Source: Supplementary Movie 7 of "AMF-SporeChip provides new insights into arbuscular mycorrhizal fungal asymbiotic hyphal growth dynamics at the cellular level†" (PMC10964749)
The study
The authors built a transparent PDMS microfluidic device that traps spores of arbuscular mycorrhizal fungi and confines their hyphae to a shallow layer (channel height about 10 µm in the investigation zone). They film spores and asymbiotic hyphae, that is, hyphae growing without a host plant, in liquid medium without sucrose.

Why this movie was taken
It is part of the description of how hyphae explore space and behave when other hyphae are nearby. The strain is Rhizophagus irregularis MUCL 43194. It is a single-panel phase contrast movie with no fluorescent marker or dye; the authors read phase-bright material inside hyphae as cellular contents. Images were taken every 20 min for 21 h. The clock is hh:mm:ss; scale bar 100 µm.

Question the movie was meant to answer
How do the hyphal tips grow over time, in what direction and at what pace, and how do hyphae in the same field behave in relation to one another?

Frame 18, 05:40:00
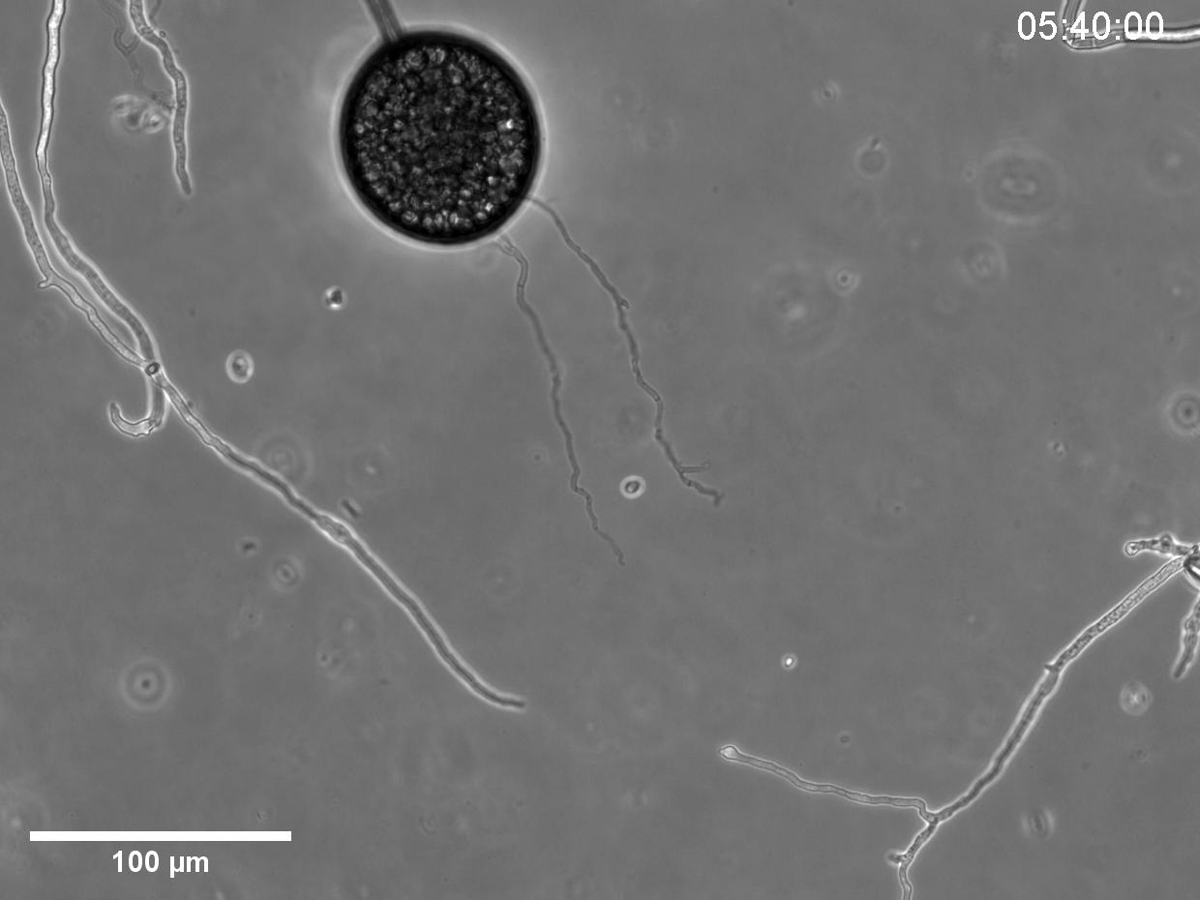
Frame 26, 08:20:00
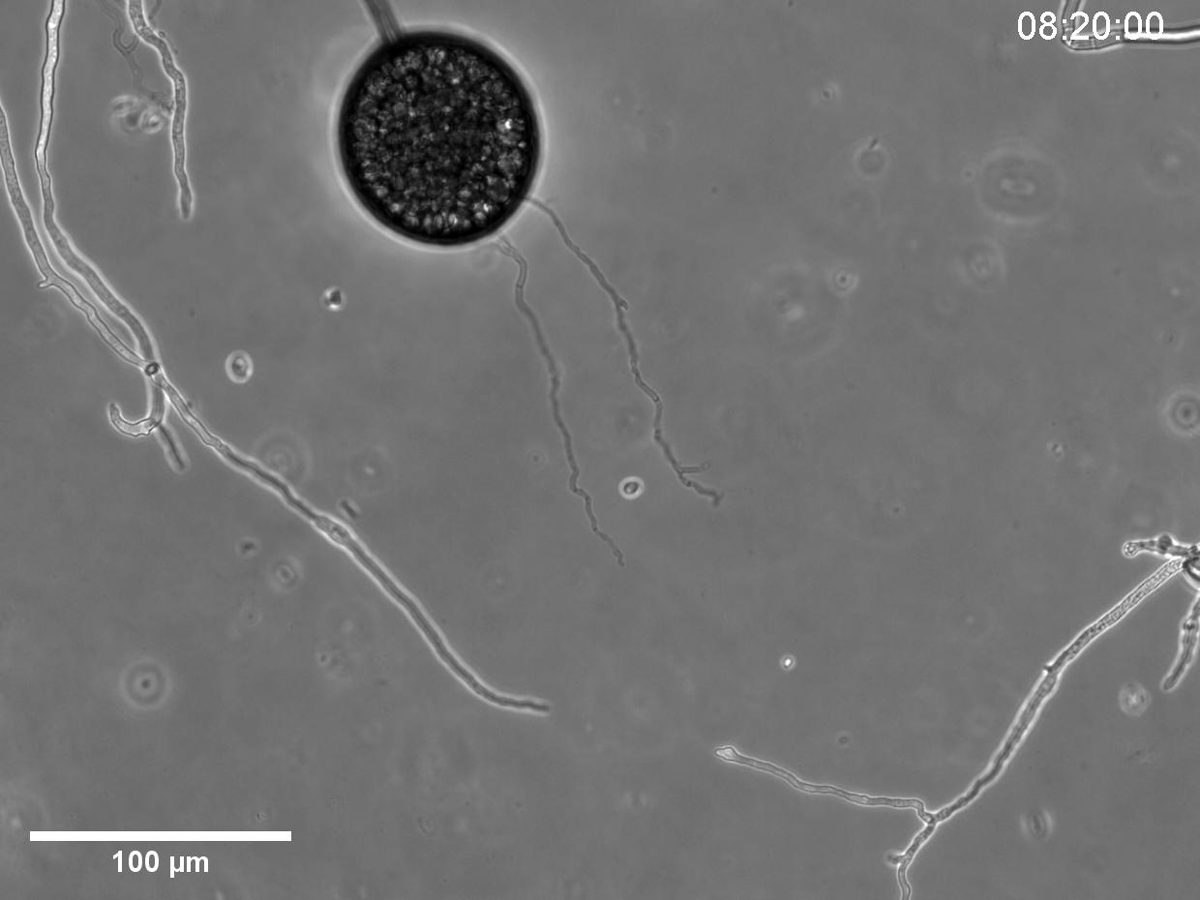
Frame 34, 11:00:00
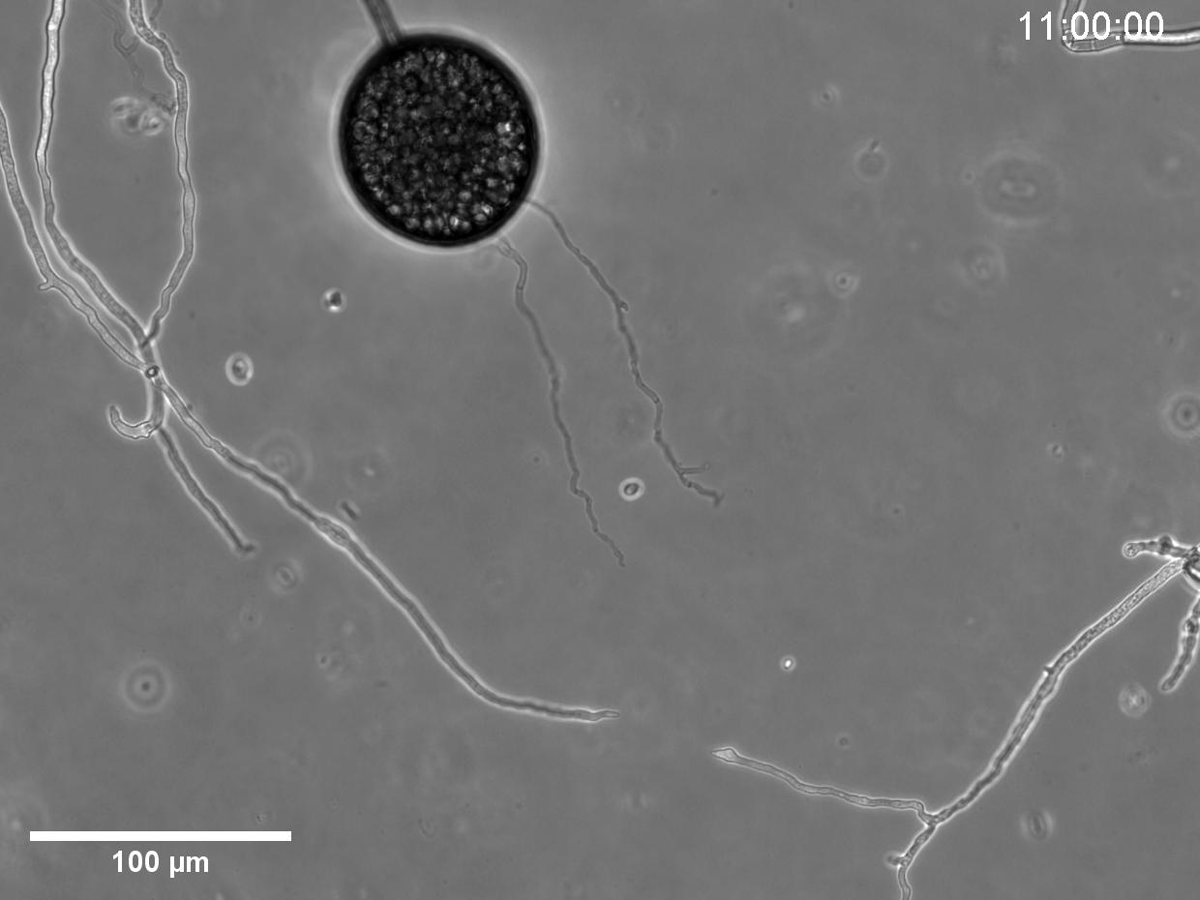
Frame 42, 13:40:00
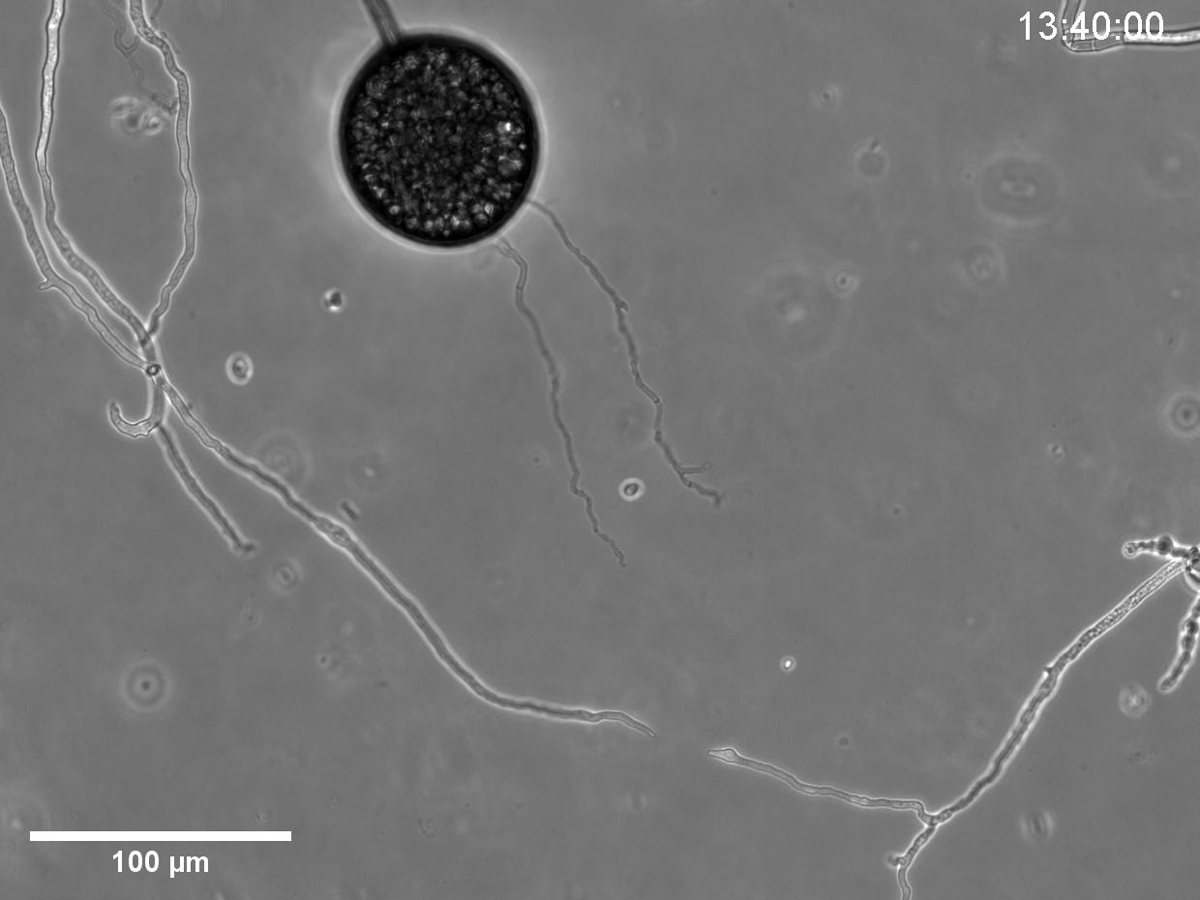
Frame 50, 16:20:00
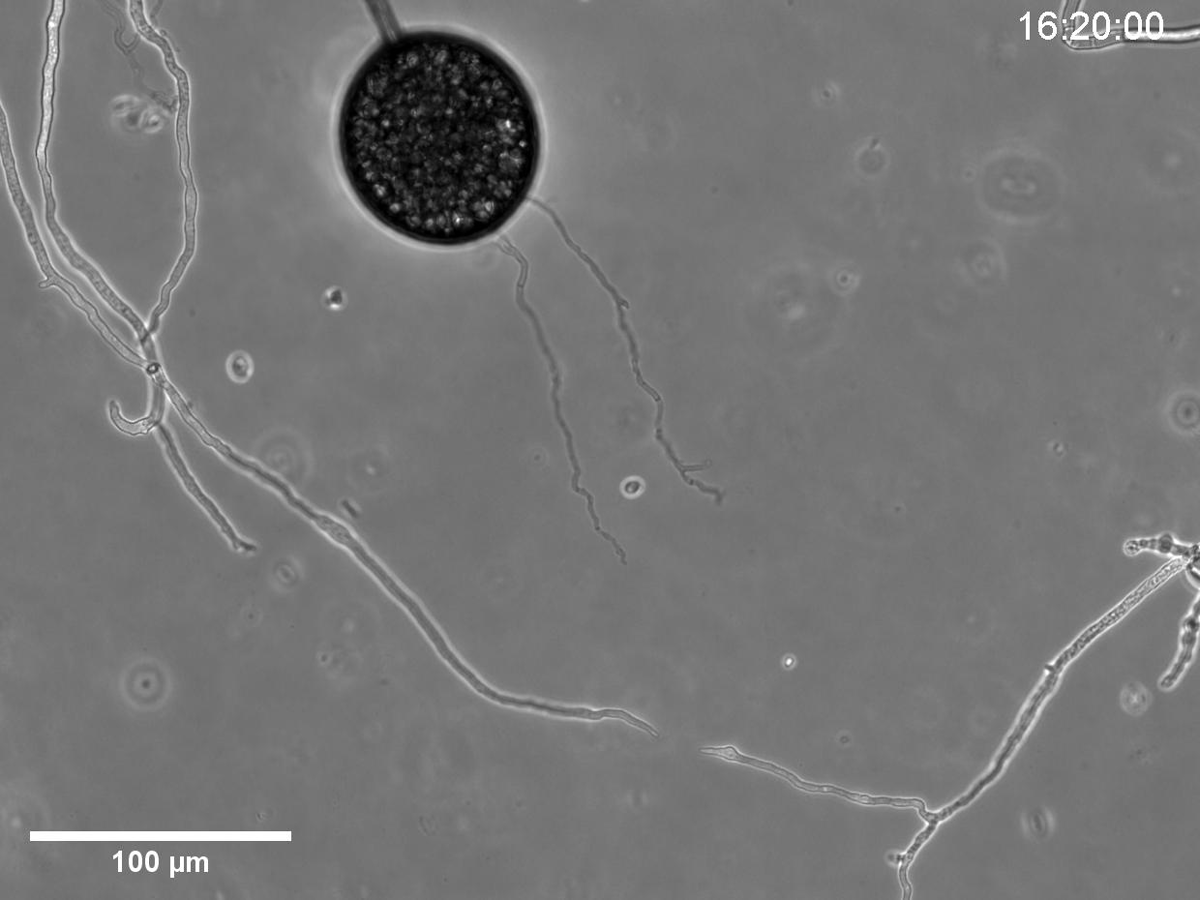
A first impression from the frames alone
A dormant apex begins to creep as another hypha turns toward it about 80 µm away, and the pair then closes end to end. Seen: the long hypha leaves its straight course after 04:40. The distant branch, unchanged until then, puts out a point on its facing side by 05:00–05:20, with roughly 80 µm between the tips. The gap then closes in steps to tip-to-tip contact by 21:00. Known: the authors report this pair as a tip-to-tip anastomosis. Inference: the part worth a second look is the near-coincident change in both tips at long range, and the strong asymmetry. One apex covers nearly all the distance in bouts, while the other creeps about 8 µm and ends as a rounded bright cap that holds still to be met. This may be a searcher/receiver division of roles. A two-way diffusible signal is possible, but this is one pair and the first point is under 1 µm.

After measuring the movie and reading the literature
Resting fungal tip restarts as another approaches
In one filmed pair, a resting fungal thread tip began a slow creep at about the time another thread, some 80 µm away, turned toward it and later met it, but a neighbouring tip with no partner began to grow at about the same time, so the film does not show that the two signalled each other at long range.

The test that would decide this case is missing: the film has one facing pair, no washed-out cue and no randomised turns. What follows is one event with a handful of bystander tips.

The event is real. After registration, the facing apex is still to within about 0.1 µm until frame 16, is 0.6 µm longer at frame 17 (05:20), and reaches about 8 µm by frame 53. Area growth gives the same start at two of three thresholds, and the change in shape can be seen. The long hypha holds a heading near 40° to frame 17 and swings to 13-14° by frames 19-20, where the facing apex lies at 11-12°. The straight gap was 81 µm at frame 17. It then advances in bouts to contact at frames 63-64, while the other apex stops and swells into a bright cap.

The reading as long-range dialogue is weak. At the right edge a second resting apex, apparently on the same branch system and facing no partner, also starts, at frame 15 by the one threshold that worked and by frame 20 on the others. It gains about 7 µm by frame 26, several times the facing apex. Yet only 2 of 6 non-facing apices restarted, and one of those soon met another hypha; four stayed still. These counts are too small to call the restart either specific or general, and the right-hand apices may share cytoplasm. The paper's own plot counts against the coincidence too: it has the right apex rising at about 200-220 min, before the turn, where I measure no growth.

The asymmetry repeats in 2 of 2 other fusion movies; the restart in 0 of 2. In Movie 8 the receiver's bulge enlarged before a partner came into view. Movie 9 includes a large turn at a debris particle, a reminder that turns need no partner. A growing tip meeting an older resting one is enough to explain the roles. Alternating bouts were not supported.

The source paper already shows this pair, plots both tips and infers signalling; its supplements add nothing on it. A diffusible cue with a leading tip was proposed for wounded mycorrhizal hyphae, as cited in PMC7989550. What is left as new is a timing relation in one pair, which a non-facing neighbour largely undercuts. Facing and non-facing apices counted over many pairs, at shorter intervals, would settle it.

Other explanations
1. Two-way diffusible signalling at about 80 µm, waking the resting apex (about 15%). For: turn and first point within 1-2 frames, accurate heading at frames 19-30; 4 of 6 non-facing apices stayed still. Against: the partnerless right-edge apex; 0 of 2 other movies; Fig. 5c puts the first right-hand growth at about 200-220 min, before the turn and at a gap of about 130-140 µm.
2. One-way homing by the long hypha, restart unrelated (about 50% that the turn is homing; compatible with the preferred view). For: heading meets bearing, contact follows. Against: 1 pair; later errors up to about 21°; the lower branch turns sharply near frames 57-60 with no partner visible; in Movie 9 the large turn came at a debris particle.
3. Chance turn and meeting (about 20%). For: no null distribution. Against: repeated correction and end-on contact; 2 of 2 other movies also end in contact, but these were chosen by the authors as fusions.
4. Searcher/receiver roles: asymmetry 3 of 3 including this pair; cannot be told from growing versus older resting tips.
5. Focus, drift or halo artefact for the first point (under 5%): persistent and visible as shape change.
6. Alternating growth of the two tips: not supported; rate correlation 0.15, 0.24 of shifts as high or higher.

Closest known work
PMC10964749 (source; opened): nearest; same pair, asymmetry, stop-and-go plot and inferred signalling. Left as new: the timing of first point against turn, and the non-facing apex comparison.
PMC7989550 (opened, passages): hyphal healing in Gigaspora and R. irregularis; says attraction between growing tips was observed in Gigasporaceae and suggested in Glomeraceae by de la Providencia et al. 2005 (not opened), who proposed a diffusible substance with one tip leading a signal-response sequence. Nearly the searcher/receiver idea; differs in being wounded hyphae.
PMC10522335 (opened, passages): Arthrobotrys flagrans tips oscillate alone, then in antiphase near a partner, about 104-117 s periods; too fast for 20 min frames, another phylum.
PMC13075794 (opened, passages): Neurospora EOP-1 oscillates at single tips before fusion; molecular marker, germlings.
PMC9938072 (not opened, abstract only): R. irregularis anastomosis under fungicides.

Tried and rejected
Colony-wide pauses: the lower-left branch restarts at frame 50, near the long hypha (51) and a hypha entering at the top (50-51), with rate correlation 0.57 in a hand-chosen window (frames 36-60). Rejected: that branch had stopped at a debris particle, and the wider window gives 0.06. Facing apex against lower-left branch: -0.33 to -0.46, not tested against a null. Alternation of the pair: not above the shift null.
Failed measurements: dark-wall tracker of the facing apex; right-edge tip trackers unstable at frames 19-22; two of three area thresholds for that apex; local alignment in a check returned zero shift; a check stopped on an error.
Three other right or left stubs (x 1130, 890 and 45) change in contents or brightness later but show no clear extension at frames 14-24; the hook tip grew at frames 1-6 and then stopped.

